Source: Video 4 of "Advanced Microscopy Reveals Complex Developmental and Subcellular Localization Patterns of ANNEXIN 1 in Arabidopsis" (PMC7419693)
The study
The authors tag ANN1, a calcium-dependent phospholipid-binding protein, with GFP under its native promoter (proANN1::ANN1:GFP) and use several kinds of microscopy to follow where it is found in the organs, tissues and cells of living Arabidopsis thaliana seedlings.

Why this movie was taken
It is part of the description of ANN1 in the root epidermis, where trichoblasts are the cells that form root hairs. It follows an elongated trichoblast of a transgenic root during root hair initiation and growth, with no stress treatment. Green is ANN1-GFP, the only marker; brighter means more fusion protein signal. Single panel, light-sheet fluorescence microscopy, maximum intensity projection of a Z-stack, so depth is flattened. The root grows in medium in the microscope chamber. The printed clock runs from 0 to 140 min over about 70 frames; the exact frame interval of this file is not certain (the methods give 5 min for light-sheet imaging in general). Scale bar 20 µm.

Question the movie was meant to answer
Where is ANN1-GFP in the trichoblast and the root hair, and does its distribution or amount change over time?

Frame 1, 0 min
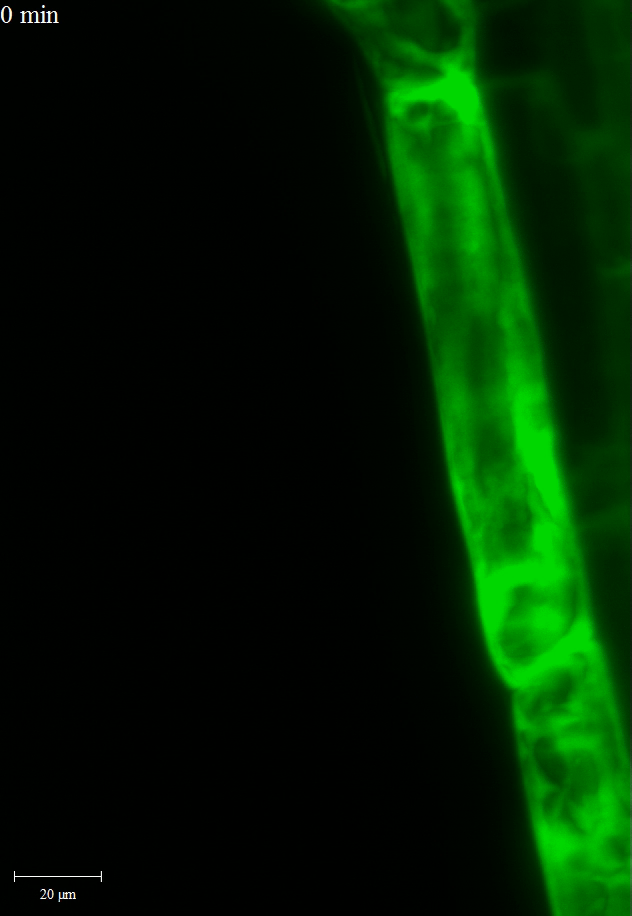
The system is an epidermal trichoblast, a root cell that switches from elongating along the root to pushing out a hair by local wall loosening and then tip growth. In Arabidopsis the hair site normally lies near the end of the cell facing the root tip, where ROP GTPases, reactive oxygen species, calcium and actin-guided vesicle delivery focus expansion. ANN1 binds phospholipids when calcium rises, and other work links it to calcium entry in root cells, so it could act at such a site. The movie asks whether ANN1-GFP, made under its own promoter, gathers there as the hair forms.

At 0 min the trichoblast has already elongated to about 135 µm and has no hair. ANN1-GFP fills its peripheral cytoplasm and the strands around darker spaces, which are probably vacuole. The protein is strongest in cytoplasm at both end walls, along the inner side and around a rounded, dimmer compartment at the lower end. There the outer wall bows slightly outward, so this is probably the initiation site. The cell above flares outward at its own lower end, perhaps an older hair base, which would place the root tip below. Neighbouring tissue is much dimmer, suggesting less ANN1-GFP, although deeper cells also lose signal. Brightness may partly reflect cytoplasmic thickness in this projection.

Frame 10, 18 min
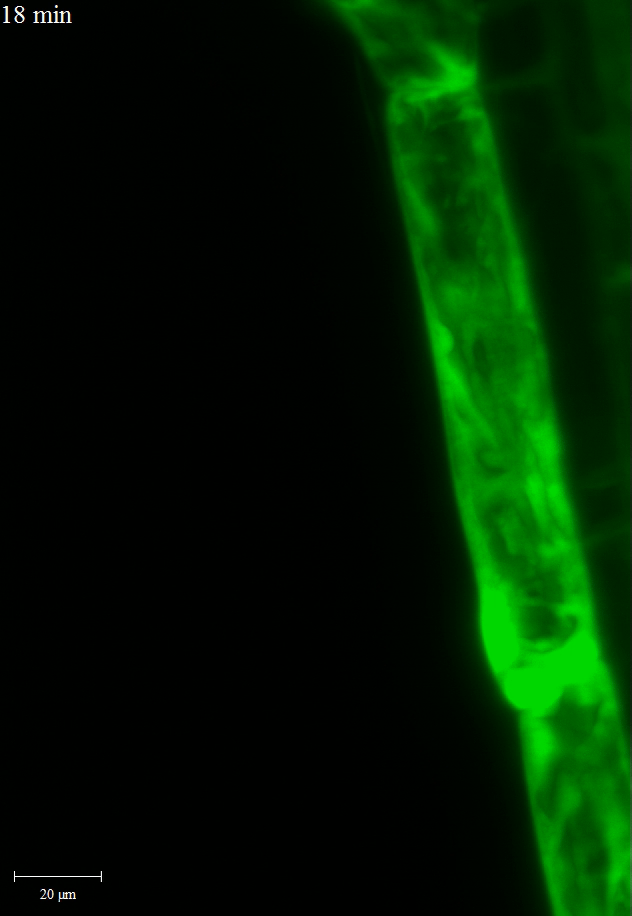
The trichoblast is keeping a pool of ANN1-rich cytoplasm at the presumed hair site while the rest of its cytoplasm streams. ANN1-GFP patches along the inner side and at the upper end shift or fade within minutes, but the patch against the bowed outer wall persists throughout, varying in size. The mass at the lower end wall waxes and wanes instead: it is broad at 6 and 12 min, thin at 8 and 14 min, and broad again at 16–18 min, as expected of cytoplasm streaming past the end wall. The rounded dim compartment reshapes from one time point to the next, so it is probably a vacuole lobe.

The outer wall now bows slightly more, consistent with early local wall loosening, though no hair has emerged. The cell is also still lengthening: its lower end moved about 5 µm from the nearly fixed upper end. Cross walls in the neighbouring file shift the same way, so this is elongation of the tissue and was not complete at 0 min.

Actin-dependent accumulation of cytoplasm probably explains much of the pool. Calcium-dependent membrane binding by ANN1 could contribute, but thick cytoplasm and saturated signal prevent separating the two.

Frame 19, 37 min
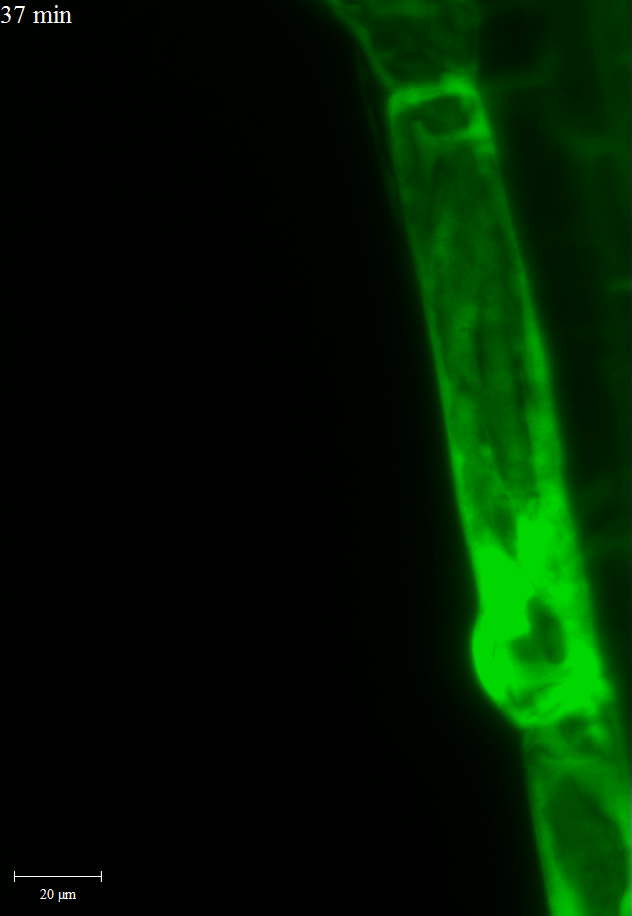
The trichoblast has moved from a slight bow to a distinct hair bulge. Its outer wall near the lower end has become a rounded dome, about 3 µm farther out than at 18 min, with the outline clear by 31–37 min. This is far slower than the roughly 1 µm/min or more typical of established Arabidopsis hair tips, so local wall loosening under turgor is the likelier process; tip growth has not visibly begun.

ANN1-rich cytoplasm lines the bulge throughout, while the mass along the end wall breaks up around changing vacuole-like spaces. By 37 min the pool also extends up from the bulge and across the cell. Streaming, probably along actin, could concentrate existing ANN1-GFP here without new synthesis. The shank is dimmer, but the cells above and below have dimmed almost as much, so bleaching or focus may explain that loss and it is not evidence that the shank has supplied the pool. Saturation still hides whether ANN1 is enriched at the bulge membrane.

The lower end shifted about another 3 µm, so slight elongation continues alongside bulging.

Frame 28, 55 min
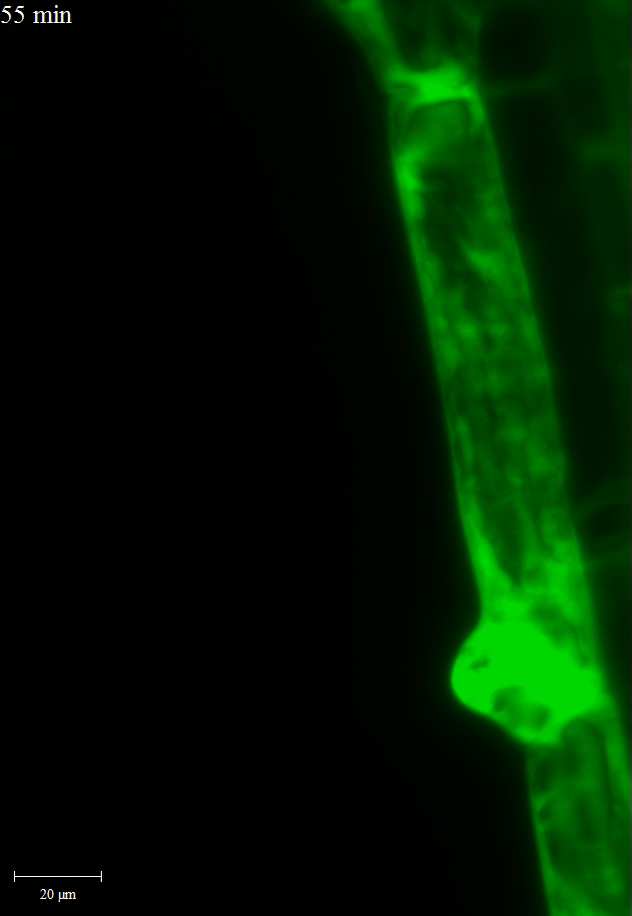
The trichoblast is turning its bulge into a clear hair dome and packing ANN1-rich cytoplasm into it. The outer wall advances about 5–6 µm in 18 min, and outgrowth seems faster after 45 min (roughly 0.35 µm/min, against 0.27 before). A concave shoulder now separates the dome from the shank. This suggests that expansion is becoming focused, perhaps approaching the switch to tip growth, though there is still no tubular hair.

The pool first withdraws from the inner side by 41–45 min into a wedge along the outer wall, while a dim, probably vacuolar space occupies the rest. It then shifts into the dome by 49–53 min and spreads back across the cell by 55 min. ANN1-GFP therefore stays at the expanding wall while its inner boundary is remodelled, as expected if actin holds cytoplasm there. Shank patches keep streaming, so redistribution could suffice without new synthesis. The saturated signal fills the dome's interior, so it does not show selective membrane binding.

The lower end moves about another 4 µm. Cross walls of the neighbouring file move down in proportion, so this is axial elongation of the root tissue and not merely swelling of the hair base.

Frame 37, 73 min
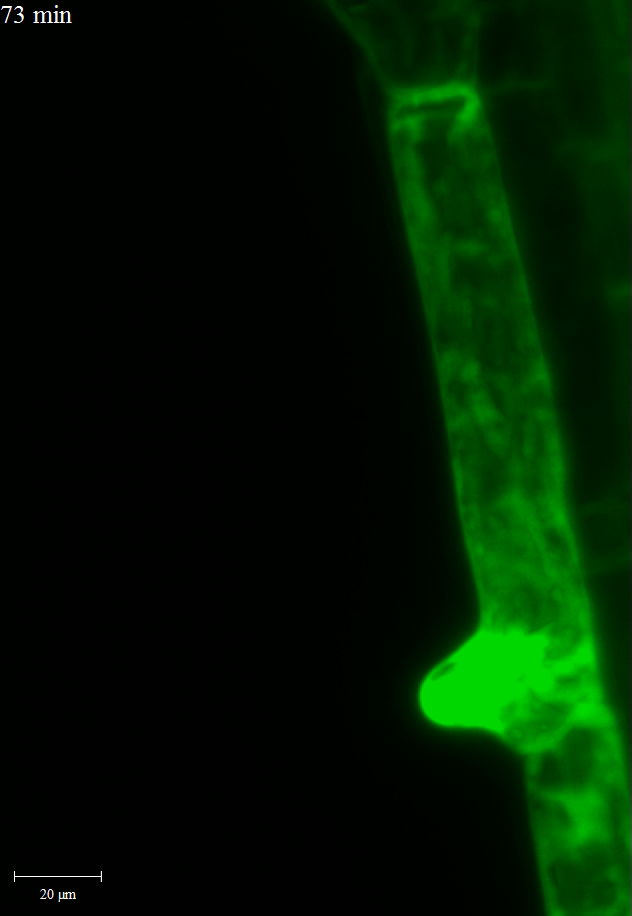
The trichoblast is turning its dome into a short hair, probably passing from bulging to tip growth. The apex advances about 8 µm in 18 min (roughly 0.4 µm/min, perhaps 0.5 after 67 min) while the shoulder above stays nearly fixed. The dome narrows into a blunt nose tilted toward the cell's lower end, so expansion is now concentrated at the apex. The rate is still below that of typical established hairs.

ANN1-rich cytoplasm caps the apex throughout, but the cap is thin at times: small vacuole-like spaces come within about 4–5 µm of the tip at 57–59 min and along the upper flank at 65–67 min. At 57–65 min a second dense mass lies against the inner wall; by 73 min it has thinned and cytoplasm nearly fills the hair. Actin-based delivery probably maintains the cap, as in other root hairs. The upper-end cytoplasm shrinks to a thin band and the shank dims, but the cell above dims at least as much, so redistribution into the hair is plausible without being shown. Saturation hides any rise in total ANN1-GFP or enrichment at the tip membrane.

The lower end shifts only about 2 µm, so elongation is probably ending.

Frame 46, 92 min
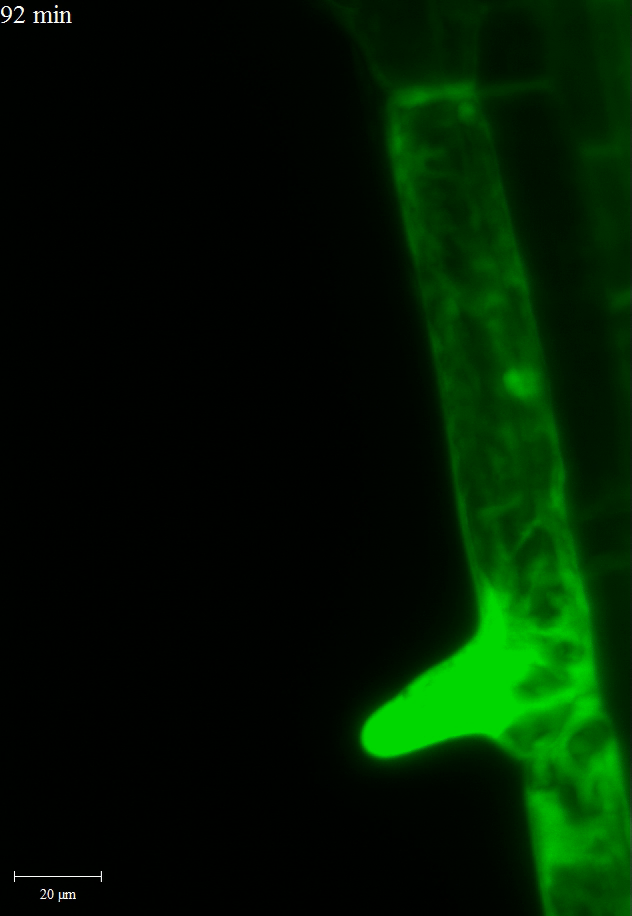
The trichoblast has switched to tip growth. Its apex advances about 16 µm in 19 min, at roughly 0.75 µm/min before 81 min and about 1 µm/min afterward, reaching the range of established hairs. The blunt nose has become a tapering hair with a narrow apex about 9 µm wide, still tilted toward the cell's lower end. The end wall moves only about 1 µm more, until about 80 min, and then stays put, so axial elongation ends as the hair tip accelerates.

ANN1-rich cytoplasm fills the apex throughout, but the hair behind it is briefly invaded: at 83 min a rounded, dim compartment about 9–10 µm across, probably a vacuole, lies inside the hair with its front only about 8 µm from the tip. It is absent at 81 min and almost gone at 85 min, so vacuole can come close to the young tip for a few minutes without stopping its advance. In the cell body, cytoplasm against the inner wall is broken up by dark, probably vacuolar lobes and strands, leaving a dense wedge along the upper shoulder. Cytoplasm is probably moving into the hair along actin as vacuole takes over the base.

A bright streak on the shank's inner side at 79–81 min is gone by 85 min, and a rounded body appears there at 92 min, probably a streaming cytoplasmic clump, though a nucleus is possible. Saturation still hides tip-membrane enrichment and new synthesis.

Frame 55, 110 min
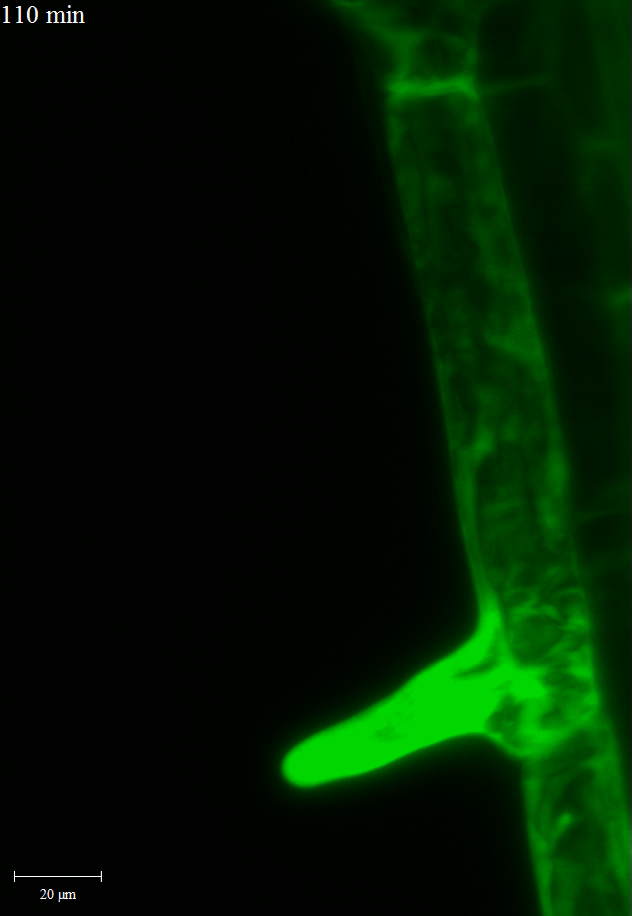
The trichoblast is now in steady tip growth. Its hair lengthens by about 19 µm in 18 min, a nearly constant 1.1 µm/min within the usual range for established Arabidopsis hairs, while its apex stays about 9 µm wide. Expansion therefore remains confined to the tip, probably where calcium, ROP signalling and actin-guided secretion supply new wall and membrane.

ANN1-rich cytoplasm keeps filling the apical region even as the interior behind it is rearranged. A dim, probably vacuolar lobe enters from the base along the lower flank by 98 min and extends well into the hair at 102–104 min. It stops roughly 20 µm short of the tip, then draws back or is covered by cytoplasm by 110 min. Actin probably holds the vacuole off the apex, as in other root hairs.

Shank and upper-end patches keep shifting. The rounded body seen at 92 min is absent by 94 min, favouring a streaming clump over a nucleus. Saturation still prevents judging tip-membrane enrichment.

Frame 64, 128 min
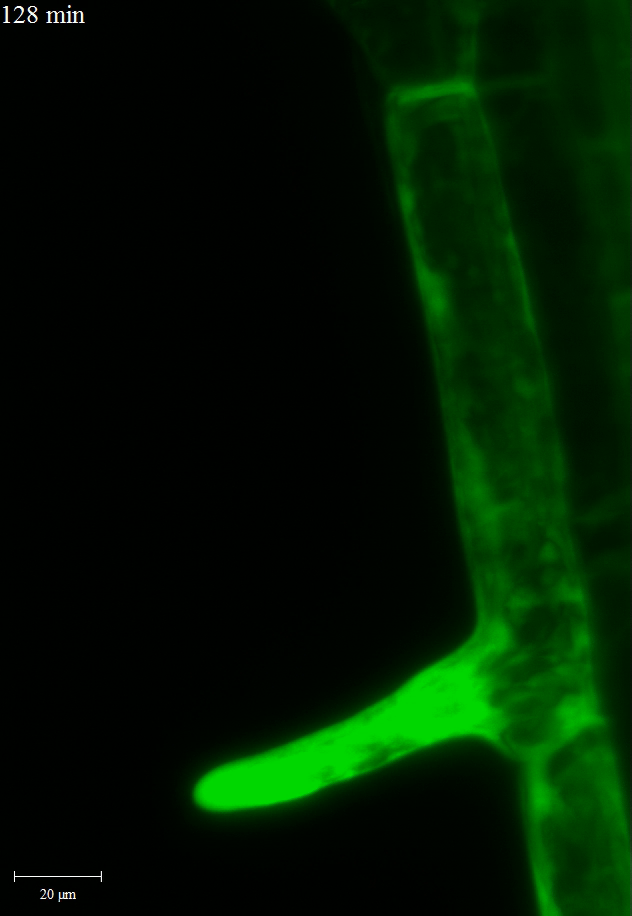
The trichoblast continues steady tip growth: its hair lengthens by about 21 µm in 18 min, close to 1.2 µm/min and barely faster than before, with the apex still about 9 µm wide. New wall is now laid down almost perpendicular to the cell's long axis, so the hair curves gently away from its earlier tilt toward the lower end. The tip growth machinery has probably re-aimed slightly; the cause is not visible.

ANN1-rich cytoplasm fills the apical 20 µm throughout. A dim, probably vacuolar lobe along the lower flank at 118 min again stops about 20 µm behind the tip. It is covered or withdrawn by 120 min, reopens at about the same distance by 124 min and is small again at 128 min. The vacuole thus enters the hair in repeated brief excursions while staying out of the apex, consistent with active exclusion. At the base, dense cytoplasm reaches across to the inner wall at 116–118 min, then withdraws into the hair by 122 min, leaving dark lobes and strands.

These shifts over minutes look like cytoplasm moving to and fro. Whether the amount of ANN1-GFP also changes cannot be judged, because saturation hides any rise in the hair or tip-membrane enrichment.

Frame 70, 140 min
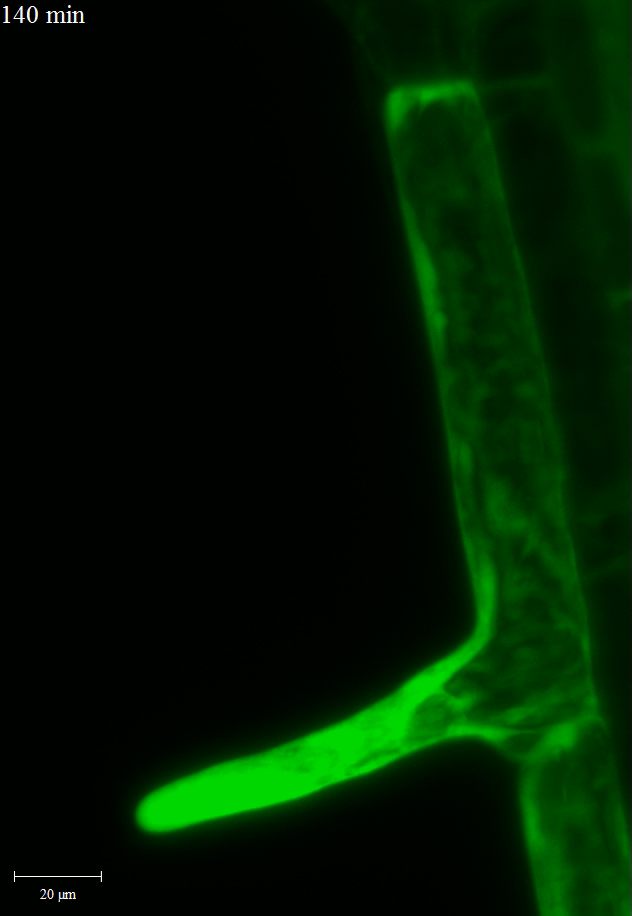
The trichoblast is still in steady tip growth: its hair gains about 14 µm in 12 min, close to 1.2 µm/min, with the same narrow apex, and now reaches about 85 µm. The bend toward perpendicular has not continued. New growth again tilts slightly toward the cell's lower end, so the earlier re-aiming was probably a small wander of the tip growth site.

ANN1-rich cytoplasm fills the apex throughout. Dim, probably vacuolar spaces along the lower flank stop about 20 µm behind the tip at 130 min and over 30 µm at 134 min, are almost gone by 136 min, and then reopen. The vacuole limit therefore fluctuates rather than staying fixed at 20 µm. By 140 min cytoplasm at the hair base is a ribbon along the upper shoulder beside a dim compartment. This compartment appears at the hair base at 132–134 min, is partly covered at 136 min and is clear again at 138–140 min. Its signal lies between those of the cytoplasm and the dark spaces of the cell body, so it could be a vacuole overlain by cytoplasm or a nucleus entering the hair, as nuclei do behind growing Arabidopsis hair tips (PMC13596882). ANN1-GFP alone cannot decide.

Upper-end cytoplasm thickens at 130–134 min, thins at 136 min and partly recovers. Overall, ANN1-GFP follows cytoplasm into the hair; saturation leaves membrane enrichment and new synthesis unresolved.

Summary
A trichoblast forms a root hair by loosening one patch of outer wall, then confining expansion to a tip that is probably supplied by actin-guided secretion. At 0 min this cell already held ANN1-rich cytoplasm near its lower end, presumably rootward, where the outer wall bowed slightly. A distinct bulge formed by 37 min, while the cell still lengthened (about 14 µm by 73 min). The bulge became a dome by 55 min and a blunt short hair by 73 min. Axial elongation ended at about 80 min, as the tip accelerated, and tip growth was clear by 92 min. The apex sped up from about 0.2 to 1.1–1.2 µm/min, then grew steadily with a constant width of about 9 µm, reaching about 85 µm by 140 min. Throughout, ANN1-rich cytoplasm stayed at the expanding site while probable vacuole spread through the base and made brief excursions into the hair, coming within several micrometres of the tip in the young hair but staying out of the apex itself. Shank patches kept shifting, as expected of streaming.

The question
The movie answers partly. ANN1-GFP occupies peripheral cytoplasm, strands and end-wall cytoplasm at 0 min, collects in the bulge at 37 min, fills the short hair at 73 min and remains strongest in its apical part at 110 and 140 min. Its distribution therefore clearly changes, following cytoplasm into the hair. The change in amount is unresolved. The shank falls to about 40% of its starting signal, but the cell above falls about as far and the cell below to about 60%, so bleaching or focus may account for much of the loss, and dimming is not proof of redistribution. Saturation and projected thickness hide new synthesis and any tip-membrane enrichment. Without free GFP, the movie cannot separate specific ANN1 recruitment from cytoplasmic accumulation.

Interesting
First, the cell kept lengthening while its bulge formed, although elongation is usually described as ending before hairs emerge (PMC4688357). I am confident of the overlap in this cell, because cross walls of the neighbouring file shifted in proportion and stopped at about the same time, which swelling of the hair base would not explain. Whether it is general needs wall-bound beads tracked in many cells.

Second, the ANN1-rich pool advances with the tip, while the probable vacuole limit is not fixed: spaces lay 4–8 µm from the tip at times between 57 and 83 min, but roughly 15 to over 30 µm behind it once the hair was long. Exclusion of vacuole may strengthen as tip growth matures, with actin holding it back. I am confident of the movement but not of the mechanism; a tonoplast marker, an actin marker and mild latrunculin treatment would test it.

Third, the pool lies at the hair site before any distinct bulge. ANN1 could help set up local calcium signalling, since *ann1* mutants lack a root hair calcium conductance and have shorter hairs (PMC4844307), or the pool could simply mark thick cytoplasm; the second is simpler, and my confidence in a causal role at initiation is low. Unsaturated imaging of ANN1-GFP against free cytosolic fluorescent protein, with a calcium sensor, and hair timing in *ann1* mutants would distinguish them.

